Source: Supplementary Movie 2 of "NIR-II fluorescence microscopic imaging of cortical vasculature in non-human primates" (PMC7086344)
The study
The authors build two microscopes, one wide-field and one confocal, that detect near-infrared light beyond 900 nm, and use them to image blood vessels of the cerebral cortex in living, anaesthetised rhesus macaques through a glass cranial window.

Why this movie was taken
It is part of the wide-field work on flow in cortical vessels. The dye indocyanine green (ICG), which binds serum proteins, was injected intravenously (1.43 mg/kg in the wide-field experiments); bright grey marks fluorescence from dye in the blood. Excitation was a 780 nm LED, detection an InGaAs camera. Single panel, greyscale. The blue and red arrows and the words "Vein" and "Artery" are overlays added by the authors, not signal. Wide-field images also contain out-of-focus light from above and below the focal plane. Wide-field imaging elsewhere in the paper ran at 25 frames per second; the rate, objective, depth and scale of this movie are not stated, and no clock or scale bar is printed.

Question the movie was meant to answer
In which direction does blood move in each vessel and branch, and can this be used to tell vessel types apart?

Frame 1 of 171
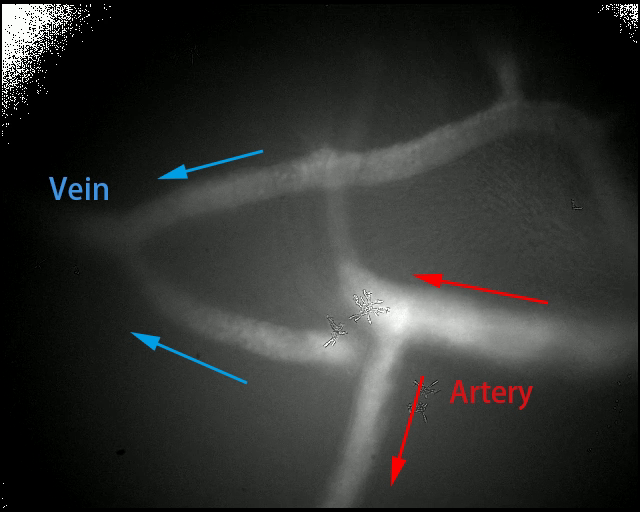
Vessels on or near the surface of a living macaque's cortex are carrying blood labelled with ICG. The dye binds serum proteins, chiefly albumin, so it stays mostly in plasma and marks the lumen rather than the vessel wall. Cortical arteries normally divide to distribute blood to penetrating arterioles and capillaries, while venules merge into veins that drain it. Flow should therefore diverge at an arterial fork and converge at a venous one, which is the test this movie applies.

Dye already fills both vessel types, so its first arrival has passed and filling order cannot separate them here. The labelled artery is a broad trunk that splits into a large branch and a thinner one running toward the upper vein. That thin branch probably crosses the vein rather than joining it, since a faint trace continues beyond. The two labelled veins meet at a common trunk, as tributaries would. The artery is brighter, but calibre, depth, uneven illumination and out-of-focus light could all contribute.

The venous lumens look granular, probably because unlabelled red cells, singly or clumped, displace bright plasma. Such texture could serve as a natural flow tracer. One frame cannot show direction; the arrows are the authors' reading, to be tested against motion.

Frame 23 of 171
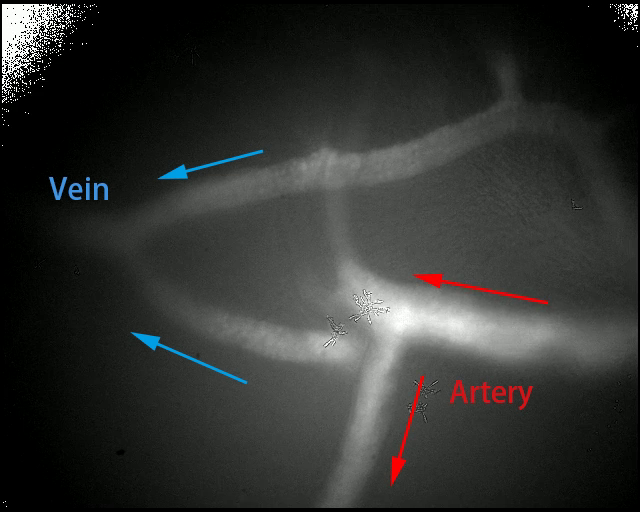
The arterial trunk pulses as labelled blood passes through it: its core brightens quickly and fades more slowly three times, with rises near frames 3, 12 and 19. Each crest is about a fifth to a third brighter than the trough, while the veins change by only a few per cent. A fast rise and slow fall is the shape of an arterial pulse, so this is probably the heartbeat. At the paper's usual 25 frames per second, gaps of seven to nine frames would be fast for a sedated macaque (roughly 110 to 135 beats per minute under ketamine, PMC4898395), so the true rate is uncertain. ICG clearance is far too slow to cause it.

The brightening reaches the upstream trunk first and the fork about one frame later, the order expected if blood runs along the authors' arrow.

In the lower vein, part of the fine texture shifts toward the confluence in most consecutive frames, also as its arrow says. Not all mottling is moving blood, though: much of it, including a banded stretch of the upper vein beside the crossing, stays put and probably belongs to the wall, nearby tissue or camera pattern.

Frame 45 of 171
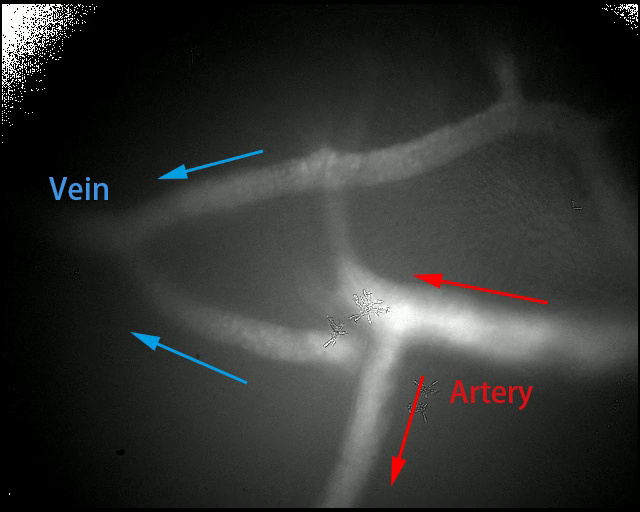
The artery keeps pulsing: its core rises sharply near frames 31 and 42 and sinks gradually after each crest, while the veins stay almost level. The rises are 11 frames apart, which at 25 frames per second would be about 0.45 seconds, or 136 beats per minute. That is close to rates reported for ketamine-sedated rhesus macaques (110 to 134 on average, PMC4898395), so the heartbeat is the likely driver. Pulsation therefore does help to separate artery from vein here.

The pulse shows as brightness rather than dilation. The bright core is slightly narrower at the crests, and the outer edge of the trunk keeps its place, so any widening of the wall is too small to see. Known pulsatile widening of cortical surface arteries is small, and out-of-focus light softens their edges. A pulsing amount or arrangement of dyed plasma and red cells in the core would fit better, though this is a guess.

Each brightening again appears upstream before it reaches the fork and the descending branch. Texture in the lower vein shifts toward the confluence throughout, supporting the arrow there. No filling front, washout or lasting change in calibre appears.

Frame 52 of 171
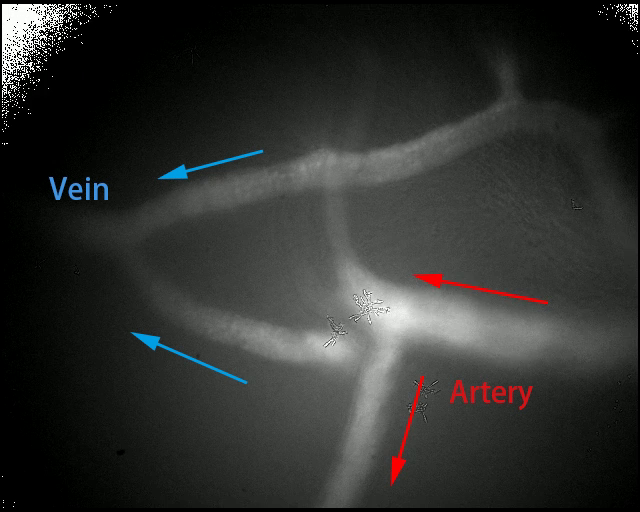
The artery is in the falling phase of its pulse. Its core loses about a fifth of its brightness from the start of the interval to the trough at frame 52, gradually rather than in one step, while the veins change by only a few per cent. ICG clearance is far too slow to explain this and would dim arteries and veins together.

After the earlier quick rises and slow falls, this is best read as another cycle of the same rhythm, probably the heartbeat. What alters the light is less certain. In simulated pulsatile flow, red cell aggregates form and break up within each cycle (PMC8113559), and such rearrangement could change how much dye light escapes. A pulsing share of more strongly dyed plasma is another possibility.

The fork begins to dim later than the upstream trunk, so the fading also runs along the artery in the direction of the arrow. Texture in the lower vein keeps shifting toward the confluence. All vessels keep their calibre.

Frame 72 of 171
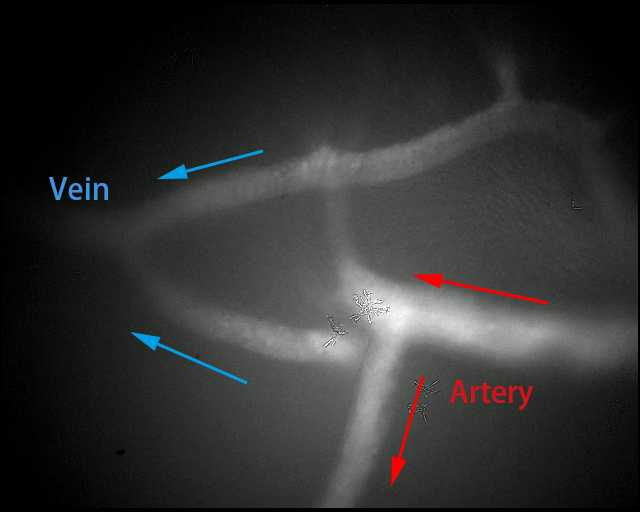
A clump moves down the lower vein while the artery beats beside it. Between frames 62 and 69 a dark patch, probably a group of red cells displacing bright plasma, slides about one vein width away from the artery and toward the confluence. Venous blood here therefore flows as the authors' arrow says, at roughly a sixth of a vein width per frame close to the wall.

The artery's fading reverses at once: its core rises near frames 53, 61 and 72, with slower falls between. The rises are seven and eleven frames apart. The short cycle also climbs and falls more steeply than the long one, which might mean that some frames are missing rather than that the heart hurried.

Brain movement through focus is a weak explanation for these swings. Blur would mainly spread the artery's light, but the total light across the trunk, above background, rises by about a third at the crests. The dark-corner speckle does switch with a small shift in image baseline, but far too small to produce them. Each brightening passes from the upstream trunk to the fork and then into the descending branch.

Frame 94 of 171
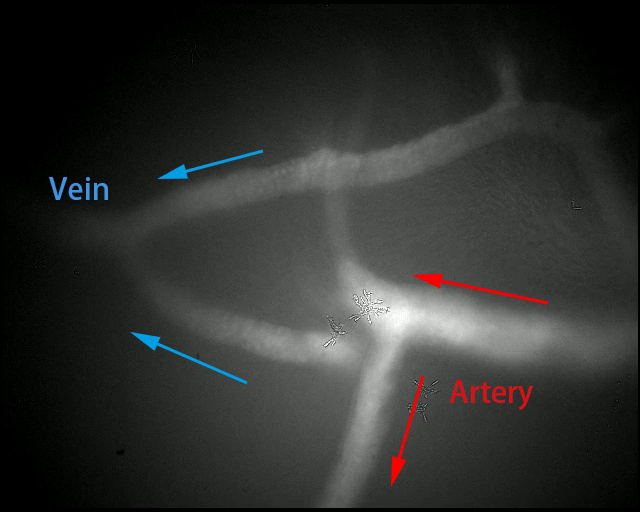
The artery goes on pulsing, with crests near frames 74, 85 and 91 and slow declines between them; the interval ends in a decline. The trunk's shifts between bright and smoother are therefore phases of a repeating cycle, not random flicker. The gap between the last two crests is short and its rise unusually steep, so beats may be irregular or frames may be missing. At each beat the brightening reaches the fork about a frame after the upstream trunk.

The lower vein's moving texture again shifts toward the confluence in most frames. In the upper vein, by contrast, much of the mottling simply stays in place, so its flow is harder to read.

The stable anatomy adds something. Where the thin arterial branch meets the upper vein, the overlap stays locally brighter and a faint line persists beyond it. This supports a crossing, with light from two stacked lumens adding together, rather than an artery emptying into a vein. The lower vein fades from view beside the descending arterial branch, so it probably passes beneath the artery or rises from deeper cortex there. Calibres do not change.

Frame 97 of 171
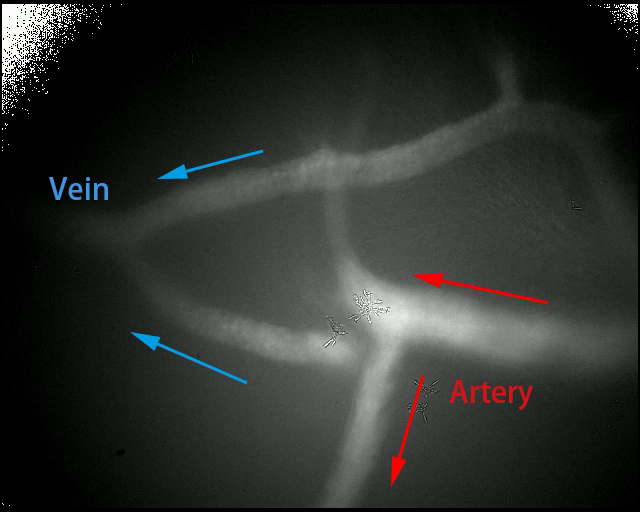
The artery reaches the end of a pulse decline: its trunk dims steadily over these frames to a trough at frame 97 and looks smoother. Its calibre and branching do not change.

In the lower vein, part of the texture does carry over between consecutive frames, displaced toward the confluence each time, while the wall and junction stay fixed. Red cells and plasma are therefore moving as the authors' arrow says. The displacement is a fraction of a vein width per frame, so it is easy to miss against camera noise and the fixed mottling that does not move. The upper vein's pattern stays largely in place, which suggests that much of it belongs to its wall, the tissue above or the camera.

The speckle that flares in the dark corners is not dye leaking from a vessel: it appears within a single frame, away from any lumen, and is probably a drop in image baseline pushing the darkest pixels out of range. The arterial fading began several frames before it, so the baseline cannot have caused that.

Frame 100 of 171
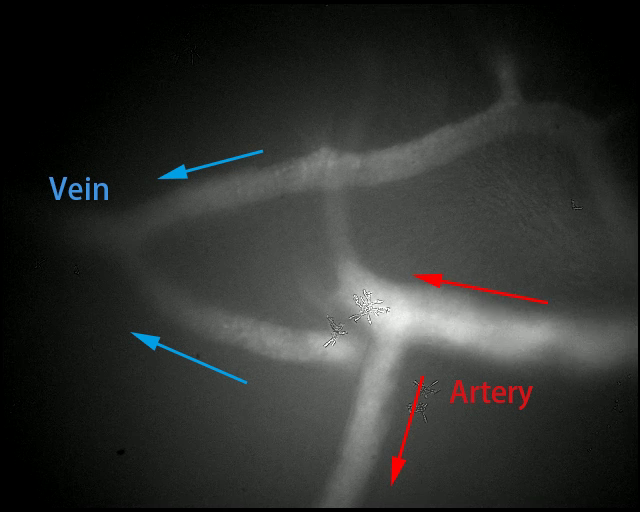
A new pulse arrives in the artery. The trunk's core brightens by about a fifth within three frames, and the rise spreads along the vessel: the upstream end is already well up at frame 99, while the fork has barely lifted and the descending branch follows still later. That order matches blood running along the arrow toward the fork. The delay is about one frame along the visible trunk. Pressure waves in arteries travel at metres per second, so over a short vessel they would usually seem simultaneous; something carried with the blood is more likely, although the movie's scale is unknown.

The corner speckle vanishes at frame 98 as the whole background, vessel-free areas included, lifts slightly. This supports the earlier reading of a baseline shift, since leaking dye could not clear that fast, and the shift is far smaller than the arterial rise.

The tissue between the vessels glows diffusely. This is probably plasma dye in capillaries too fine to resolve, plus scattered light from the large vessels; protein-bound ICG is known not to cross an intact blood-brain barrier readily. Lower vein texture moves toward the confluence, though the junction itself is too dim to show it.

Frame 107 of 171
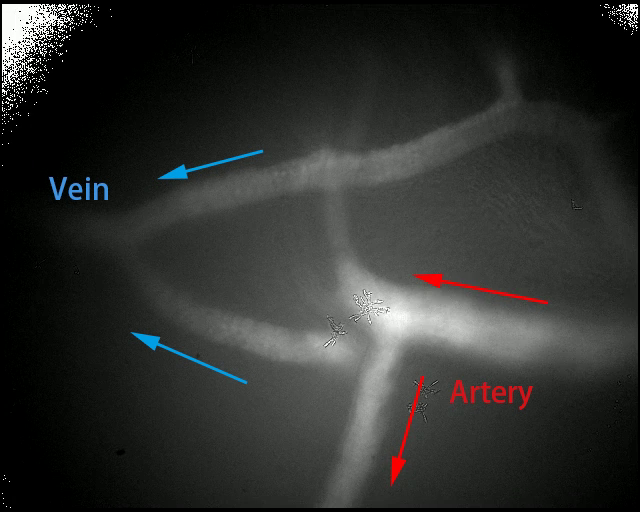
The pulse crests and then drains from the artery. The trunk peaks near frame 101 and declines smoothly by nearly a fifth to frame 107, while the fork peaks one to two frames later than the upstream end before it dims. The crest has therefore passed along the trunk to the fork, in the direction of the authors' arrow. The image baseline cannot account for this: the corner speckle returns, disappears for one frame and returns again, while the arterial decline runs through both states.

The slow fall after a quick rise is what an arterial pressure or flow wave does as the heart relaxes. The smoother look of the trunk late in the cycle probably comes with that phase; red cells rearranging as flow slows, or less dyed plasma in the core, are guesses about how brightness follows the pulse.

In the lower vein, part of the texture shifts toward the confluence in every frame, so venous blood drains steadily while the artery beats. No vessel visibly changes calibre.

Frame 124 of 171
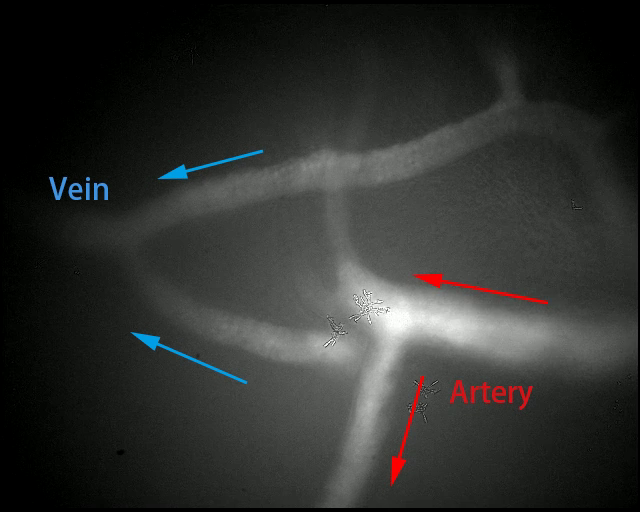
The artery beats twice more. Its trunk falls to a trough near frame 109, brightens by about a quarter within two frames, fades, then rises again near frame 119 to a crest at 121 and is falling once more at the end. The two rises are about nine frames apart, in keeping with the earlier spacing, so the recovery is part of a repeating pulse rather than a passing fluctuation. As the trunk brightens its core looks patchier, and as it dims it smooths. Both happen with and without the corner speckle, so the shifting image baseline does not explain them.

Each rise again reaches the fork after the upstream trunk, supporting the direction of the arrow. Fine texture within the trunk also shifts that way between frames, by roughly half a trunk width each time, so the arterial stream is quicker than the lower vein's.

The lower vein's texture drifts toward the confluence. The thin branch's faint continuation past the upper vein persists, still favouring a crossing. Calibres stay constant.

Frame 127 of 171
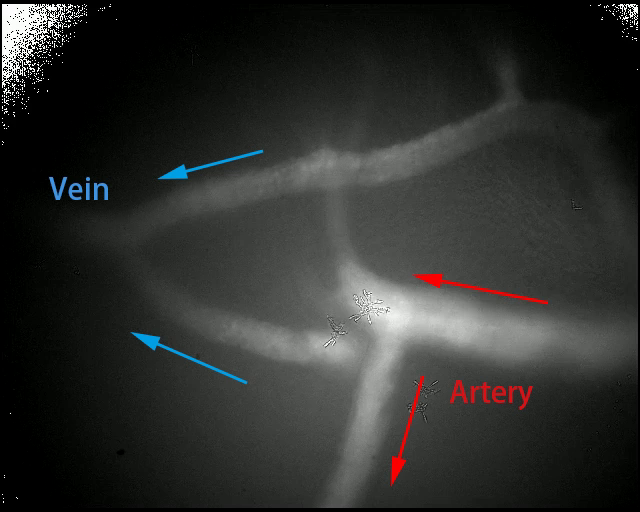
The artery finishes one pulse and begins the next. Its trunk dims over successive frames to a trough at frame 126 and starts to brighten again at 127. The fork and descending branch are still at their lowest at 127, a frame behind, as expected if the change travels downstream with the blood.

The corner speckle returns at frame 127, after the fading is over, so the drop in image baseline that probably causes it did not produce the dimming. That drop does explain why the upper vein, the thin branch and the vessel-free tissue all dip together in this last frame. There is no need to invoke brain movement through focus.

Both veins keep their grain and no vessel clearly changes calibre. Three frame steps are too few to read venous direction here: the lower vein shows no consistent shift.

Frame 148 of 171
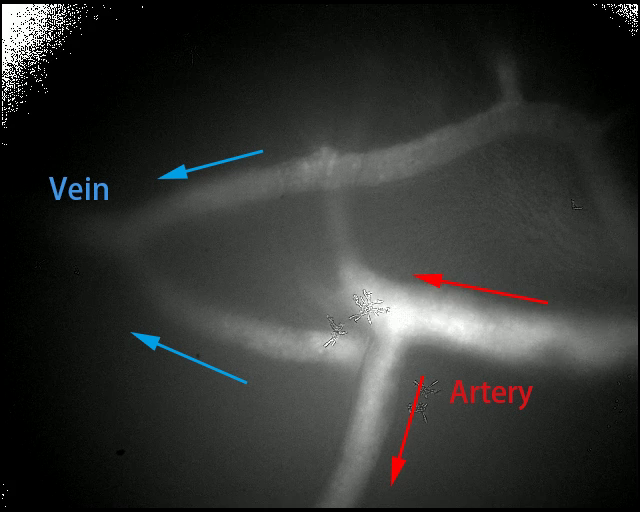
The artery pulses three times, rising near frames 127, 138 and 146, with crests near 129, 141 and 148 and slow declines between. The crests are 12 and 7 frames apart. The last rise is unusually abrupt, so a beat may have come early or frames may be missing. The corner speckle switches several times meanwhile, but the baseline shift behind it is a few per cent at most, against arterial swings of about a quarter.

The veins do not follow these swings. The lower vein instead drifts slowly dimmer and then brighter over tens of frames, perhaps as brain movement or breathing changes its focus, although nothing recorded identifies the cause. This contrast marks the artery by its beat.

From about frame 127 to 138, darker patches in the lower vein, probably rich in red cells, advance from beside the artery toward the confluence, so venous flow agrees with the arrow. In the artery, each brightening again reaches the fork after the upstream trunk. The outer lumen of the trunk keeps its width throughout.

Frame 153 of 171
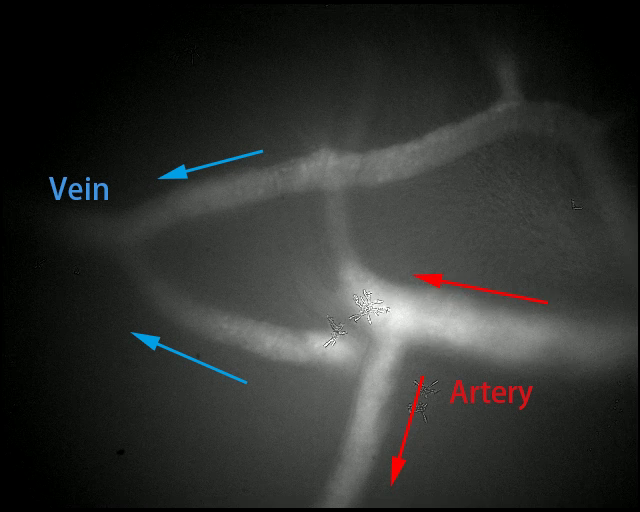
The artery passes through the falling phase of a pulse. Its bright, patchy core fades to a smooth, dimmer band, losing about a fifth of its signal, most of it in the first two frames. The trunk keeps its calibre. The corner speckle persists until after the smoothing begins and clears only in the last frame, so the baseline shift cannot have caused it.

The veins look crisper at the end because the whole image, vessel-free tissue included, lifts slightly as the speckle clears, making dim texture easier to see. The lower vein is also brightening slowly on its own. These changes do not require the focal plane to move from artery to veins, and a pure focus change would not make the artery's total light swing with the beat as it has done.

The fork dims a little after the trunk, in downstream order. Venous texture shows no consistent shift over these few frames, so this stretch adds nothing on venous direction.

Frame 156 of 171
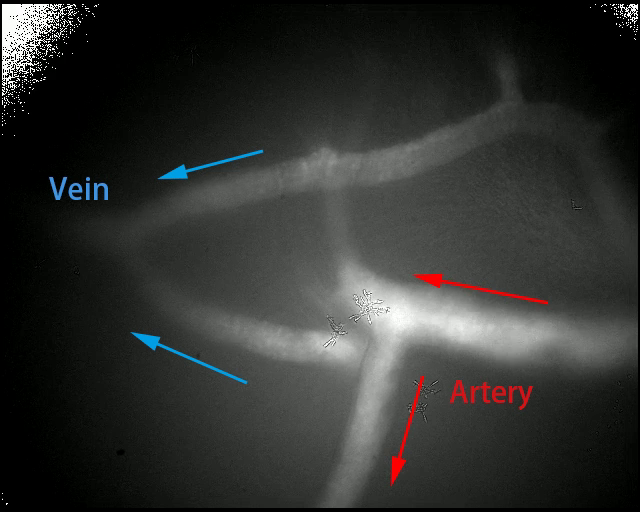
The next pulse reaches the artery. Its core brightens by about a fifth within three frames while the outer lumen keeps its width, even though the returning corner speckle signals a lower image baseline. The rise starts at the upstream end, reaches the trunk near the fork about one frame later and has only begun in the descending branch when the interval ends. That order agrees with blood running along the arrows.

This crest follows the last one by eight frames, about 0.3 seconds at 25 frames per second. That is at the short end of the spacing seen so far and quick for an anaesthetised macaque, so either the beats are irregular or some frames are missing; the succession of similar rises still makes the heartbeat the likely driver.

The upper vein dims with the lower baseline, and so does the thin arterial branch, whose own pulse is small and late enough to be hidden here. In the lower vein, part of the texture shifts toward the confluence in all three steps.

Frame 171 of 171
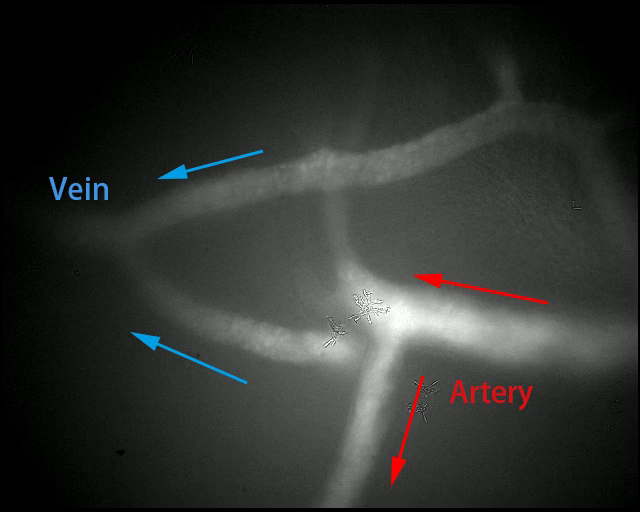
The artery completes one more pulse and starts another. Its core fades slowly from the crest near frame 157 to a trough at 165, rises by about a quarter to a new crest near 168, and is declining when the movie ends. The rises are now about 11 to 12 frames apart, so the spacing varies, but every cycle has had the same quick rise and slow fall. The outer lumen keeps its width.

The last rise again reaches the upstream trunk first, then the fork, then the descending branch. In the lower vein, part of the texture shifts toward the confluence in every frame of this stretch. Both observations agree with the authors' arrows. The veins look crisper at the end partly because the background lifts as the corner speckle clears, which makes dim texture easier to see.

The thin arterial branch's faint trace beyond the upper vein persists, still supporting a crossing. The movie ends without vasoconstriction, filling front or washout. Flow direction is best supported in the lower vein and the artery. The upper vein, whose mottling mostly stays in place, remains less certain.

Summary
Blood labelled with ICG circulates through surface vessels of living macaque cortex, with dye bound to plasma proteins marking the lumens. Both vessel types are already filled at frame 1 and stay filled to frame 171, about 6.8 seconds if this movie ran at the paper's usual 25 frames per second.

The artery pulses throughout. Its trunk core brightens by about a quarter and fades again 18 times, with a quick rise and a slower fall, on average every 9.6 frames (range 7 to 12). At 25 frames per second the longer cycles give about 125 to 136 beats per minute, near reported rates for ketamine-sedated macaques (PMC4898395), so this is probably the heartbeat. The short cycles rise and fall more steeply and may reflect missing frames. The veins hardly follow the beat. Small switches in image baseline are superimposed but are far too small to cause it. Vessel calibres and junctions stay constant, and no filling front, washout, leakage or vasoconstriction appears.

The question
The movie answers it for most vessels. In the artery, every brightening appears first in the upstream trunk, about one frame later near the fork and a further half frame or so later in the descending branch; fine texture in the trunk also shifts that way. In the lower vein, texture shifts toward the confluence in most frames, and a dark patch can be followed by eye along it from frame 62 to 69. Both agree with the arrows. The upper vein shows only a weak bias along its arrow, because much of its mottling stays put and its edges move slightly with the brain, so convergence of the two veins is only half shown. The thin branch has no arrow and no clear texture motion. Vessel type can be told apart by direction at the junctions and, additionally, by the pulse: strong in the arterial trunk, weaker beyond the fork and about 1 per cent or less in the veins.

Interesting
First, the arterial pulse is one of brightness, not visible width: the bright core narrows slightly at each crest while its total light rises by about a third. A focus change alone should not do that. Red cells rearranging as flow speeds and slows, as in simulated pulsatile flow (PMC8113559), or a pulsing share of dye-rich plasma are guesses. Recording ECG with raw intensity and a frame clock would test the heartbeat and the missing frames.

Second, the pulse reaches the fork about 45 milliseconds after the upstream trunk at 25 frames per second. That seems slow for a pressure wave over a short vessel, yet faster than the fine texture moves, so what carries it is open. A scale bar and faster imaging would decide.

Third, a thin arterial branch overlaps the upper vein and leaves a faint trace beyond it. Branch and trace share a weak pulse about two frames late, unlike the tissue beside them, which makes a crossing rather than a join likely. Confocal depth sections would show which lies above.

